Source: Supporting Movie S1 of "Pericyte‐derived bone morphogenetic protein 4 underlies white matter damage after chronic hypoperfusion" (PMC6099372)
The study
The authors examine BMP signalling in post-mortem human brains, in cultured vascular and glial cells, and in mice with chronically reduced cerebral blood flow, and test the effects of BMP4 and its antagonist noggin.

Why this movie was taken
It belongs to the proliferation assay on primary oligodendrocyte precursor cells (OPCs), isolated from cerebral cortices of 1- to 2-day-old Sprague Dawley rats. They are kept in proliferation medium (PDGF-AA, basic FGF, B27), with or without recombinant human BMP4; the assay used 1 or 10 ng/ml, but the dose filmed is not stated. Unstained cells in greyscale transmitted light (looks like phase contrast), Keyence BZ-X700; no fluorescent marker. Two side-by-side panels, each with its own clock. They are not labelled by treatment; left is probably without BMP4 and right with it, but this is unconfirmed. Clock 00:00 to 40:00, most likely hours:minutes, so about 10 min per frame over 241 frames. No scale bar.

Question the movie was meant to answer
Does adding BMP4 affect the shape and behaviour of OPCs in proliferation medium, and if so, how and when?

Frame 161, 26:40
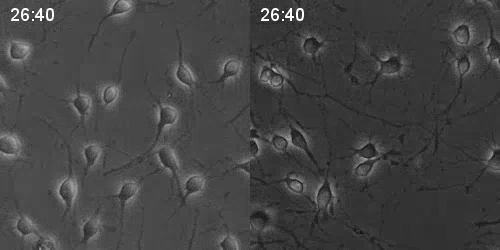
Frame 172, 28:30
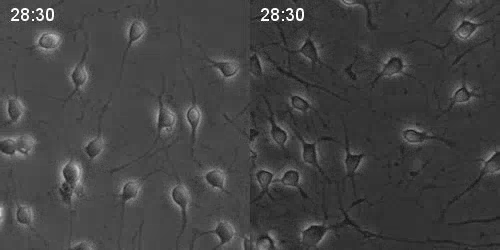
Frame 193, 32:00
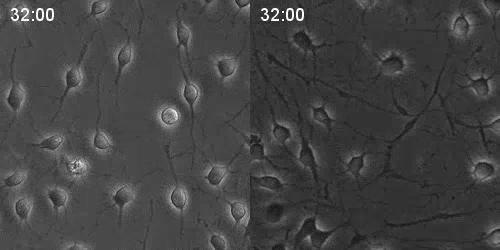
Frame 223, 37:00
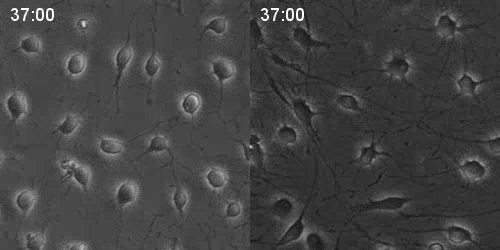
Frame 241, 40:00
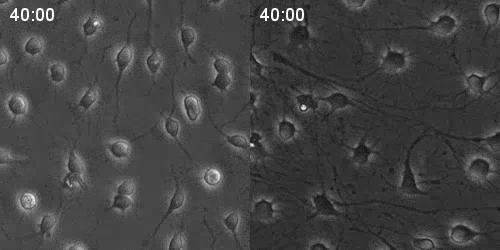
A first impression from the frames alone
Parked control OPCs go on to divide in place, whereas parked right-panel OPCs do not. Seen: following somata by position in the sampled frames, the left-panel cells that divide or round at 39:00 to 40:00 had held almost the same place for many hours, roughly since 28:30 to 30:50 for three and since about 32:00 for the fourth. Earlier left-panel cells migrated until shortly before rounding. Right-panel cells that park, such as the spike-fringed polygonal cell, are not seen dividing. Inference: immobility alone has two outcomes, a pre-division pause in the probable control and a non-dividing, spiky state in the probable BMP4 culture. Speed would then be a misleading readout of BMP4 effect, and soma shape while parked (smooth and rounded versus spiky and dark) could predict which outcome follows.

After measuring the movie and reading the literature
Sitting still does not decide which cells divide
Several untreated brain precursor cells sat still for hours and then divided on the spot, but two others sat just as long without dividing and at least one parked BMP4-treated cell did divide, so stillness alone does not have one outcome per treatment.

The decisive test, division rate against parking time for every cell in both treatments, was not run, and the movie has no cell-cycle reporter. What follows rests on chosen cells in one field per treatment.

Oligodendrocyte precursors here begin as fast bipolar migrators and end nearly immobile. The first reader saw that control cells dividing in the last hour had been still for hours, and proposed two meanings of stillness: a pre-division pause without BMP4, and a non-dividing spiky state with it.

The first half of the observation holds. All 4 named control cells kept their places, about 12 h for three and 7 h for the oval one, though only 2 had actually split by 40:00; one was elongating and one only rounded. Among 9 tracked late control dividers or rounders, 6 had been still for at least 6.5 h. But 2 had been still only about 2-3 h and 1 was mobile within 2 h of division. Two control cells parked for about 8-10 h did not divide before the movie ended, although they may later.

The contrast with BMP4 fails as a rule, on 1 clear case. A right-panel cell with an angular soma settled by 28:00, stayed about 3 h, rounded and split at 31:20, inside the reader's interval. Other right-panel divisions are weaker counterexamples: one cell drifted 19 px in its last 2 h, another was judged by eye, and a fringed edge event is ambiguous.

The simpler account is that late cells generally slow while division continues. Late two-hour displacement is low in both panels and in Movie S2, though the decline is uneven and early tracking is poor. In one S2 control window, 2 of 3 parked cells divided. Why cells slow is untested; crowding is only inference, and a genuine pre-division pause is not excluded.

What survives for the reader is narrow: the single spike-fringed BMP4 cell stayed about 20 h undivided, three other late right cells were not seen dividing, and no clear right-panel mitosis appeared in sampled frames after 31:20. This agrees with the paper's astrocyte conversion but is too few cells for a rule.

The source passages, Figure 5 and the supplement text report neither motility nor mitosis. Figure 5A appears, by eye, to have its two 20 h tiles exchanged. The nearest paper opened, on OPC self-spacing, leaves only these timings as new.

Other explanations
1) A true cell-cycle-linked pause before division in control (about 15%). For: 6 of 9. Against: 3 of 9, the 2 parked non-dividers, low movement in neighbours generally. Not excluded. 2) Strongly spiky BMP4 cells leave the cell cycle (about 40% for that subset; compatible with the main reading). For: the 1 named spiky cell undivided for about 20 h; three other late right cells undivided; no clear right mitosis seen after 31:20 in sampled frames. Against: 1 clear process-bearing right divider at 31:20, an ambiguous fringed divider at 30:10, few cells, a window near one cell cycle. 3) Different cells swapped places: rejected for 4 of 4 named cells over the stated times. 4) Stage drift or repeated frames: rejected for the late interval. 5) Different starting density or field: one field per treatment, cannot be excluded.

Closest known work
Nearest opened: PMC5903643 (passages), a model and summary of OPC self-repulsion, migration and division balancing density. Same: movement and division coexist and neighbours restrict movement. Different: adult brain, no BMP4, no timing of stillness before division. PMC9151716 (passages): OPC proliferation and process motility controlled by separate pathways; no soma parking found in the passages. PMC4884839 (passages): review, BMP4 suppresses the oligodendrocyte lineage and OPCs can form astrocytes; no tracking of division. PMC6099372 (source): conversion, not division. PMC3648797: abstract only, soma movement of migrating OPCs. What is left as new is only the small set of timings (6 of 9 late control cells still for 6.5 h or more); no retrieved paper gave them, in a search limited to open titles and abstracts.

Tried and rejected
Automatic detection of round bright cells gave 619 left candidates, mostly not mitoses, so divisions were judged by eye. Tracking failed for most early cells, for the frame-200 divider and for the early path of the right 31:20 divider. My earlier use of the right frame-132 divider as a parked cell is withdrawn: it moved 19 px net in its last 2 h. A third left non-divider was dropped because matches fell to 0.38. The fringed edge event at 180-183 is not counted.

